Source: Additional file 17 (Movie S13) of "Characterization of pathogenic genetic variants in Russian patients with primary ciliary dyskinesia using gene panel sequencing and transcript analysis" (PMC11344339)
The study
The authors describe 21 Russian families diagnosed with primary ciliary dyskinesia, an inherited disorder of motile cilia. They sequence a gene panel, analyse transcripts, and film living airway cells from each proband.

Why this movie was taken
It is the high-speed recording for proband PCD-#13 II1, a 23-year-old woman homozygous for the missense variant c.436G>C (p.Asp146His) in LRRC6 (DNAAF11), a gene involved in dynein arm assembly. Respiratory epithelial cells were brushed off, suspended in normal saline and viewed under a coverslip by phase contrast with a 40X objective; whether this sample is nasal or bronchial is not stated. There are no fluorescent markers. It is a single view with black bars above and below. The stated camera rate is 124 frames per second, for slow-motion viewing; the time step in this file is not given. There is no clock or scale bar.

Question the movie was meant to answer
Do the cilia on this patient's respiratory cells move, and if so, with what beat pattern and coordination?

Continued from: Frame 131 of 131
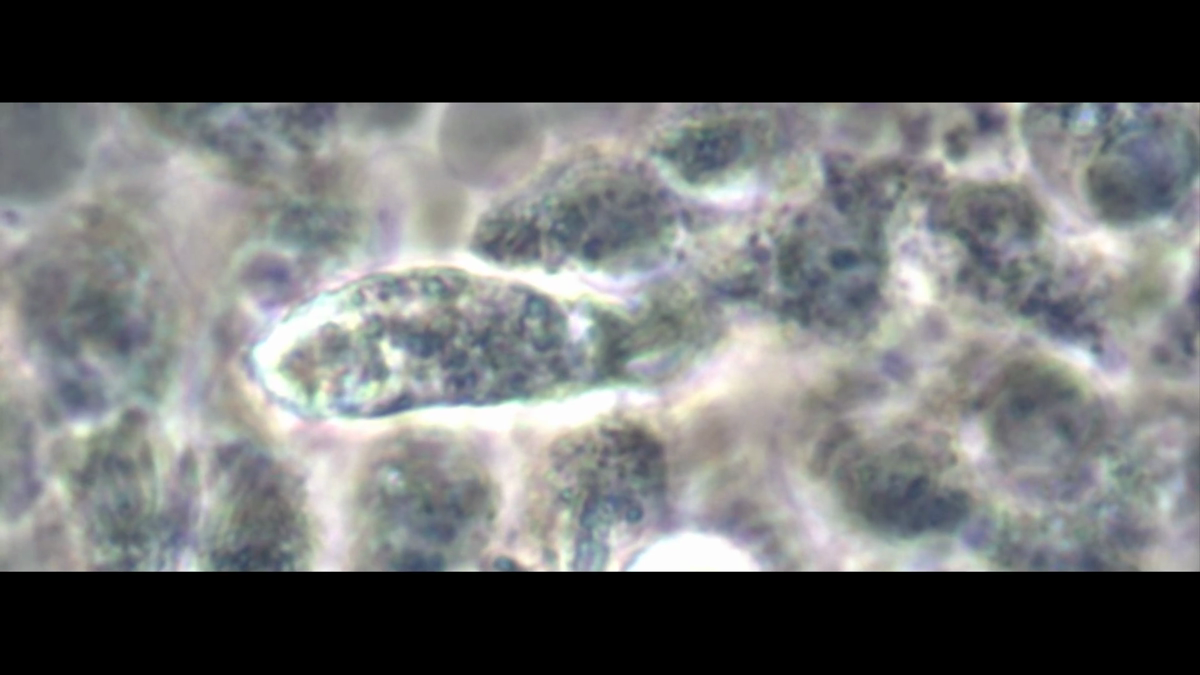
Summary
An airway ciliated cell moves mucus when ATP-powered dynein arms slide the microtubule doublets of each axoneme, and the doublets' links turn that sliding into bends. DNAAF11 helps dynein arms assemble in the cytoplasm before they enter the cilium. The central cell, probably a single ciliated cell detached by brushing, carries a tuft of cilia on its blunt apical end, so it could build and keep cilia. From frame 1 to frame 131 (about 1 s if file frames are camera frames), the tuft keeps its lean, and its streaks and pale cleft stay in place. A healthy tuft would have beaten roughly ten to fifteen times. The cell does not rock against its neighbours, its granules keep their arrangement, and no sustained current passes its apex. The whole sample creeps slowly and slides a little further from about frame 103, carrying tuft, cell and neighbours together, so this is not ciliary work. One free speck wanders throughout, changing direction and turning back late in the movie, probably by Brownian motion. Cilia that extend but do not bend are what failed dynein-arm assembly would produce, and other people homozygous for p.Asp146His lacked both dynein arms and had no nasal ciliary motion (PMC3602302).

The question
The clear tuft does not beat, so it has no beat pattern or coordination to describe. The movie answers this clearly for that tuft, but only partly for the patient. With the sample's slow shift allowed for, the tuft shows no rhythmic change across the frames, although a shared sway of about a thousandth of the cell's length at a normal beat rate should have been detectable. In another patient's recording from the same study (PCD-#020), cilia visibly beat about once every 11 file frames, so recordings of this kind can show a beat, and some 11 or 12 such beats would fit here if both files play at the same pace. Possible cilia on the cell above are also still, but other cells' cilia are hard to identify. Very slow beating, finer tremor, or a longer pause could escape notice. The arrest fits a damaging p.Asp146His, but the movie cannot show missing dynein arms or exclude injury or ATP loss.

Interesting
1. The tuft is split into leaning bundles by a lasting cleft. Cilia might stick together through mucus, or their basal bodies might be poorly aligned; in other ciliated tissues, flow helps refine that alignment. Confidence is low, since brushing or overlap could do the same. Electron microscopy of basal feet and washing with a mucolytic would help separate these.

2. The central cell's granules stay still while a speck outside it wanders throughout the movie. This probably reflects a crowded, intact cytoplasm, so a living cell may carry immotile cilia. Confidence is low to moderate, because fixed-like or ATP-depleted cells could look similar. Viability dye, ATP measurement, and ATP reactivation of demembranated cilia would test it.

3. Many neighbours are rounded and granular without obvious cilia. They could be inflammatory cells, as expected with chronic infection, or epithelial cells rounded by brushing or saline. Confidence is low, since phase contrast does not identify them. Cytology staining with leukocyte and epithelial markers, compared with control brushings, would help tell them apart.

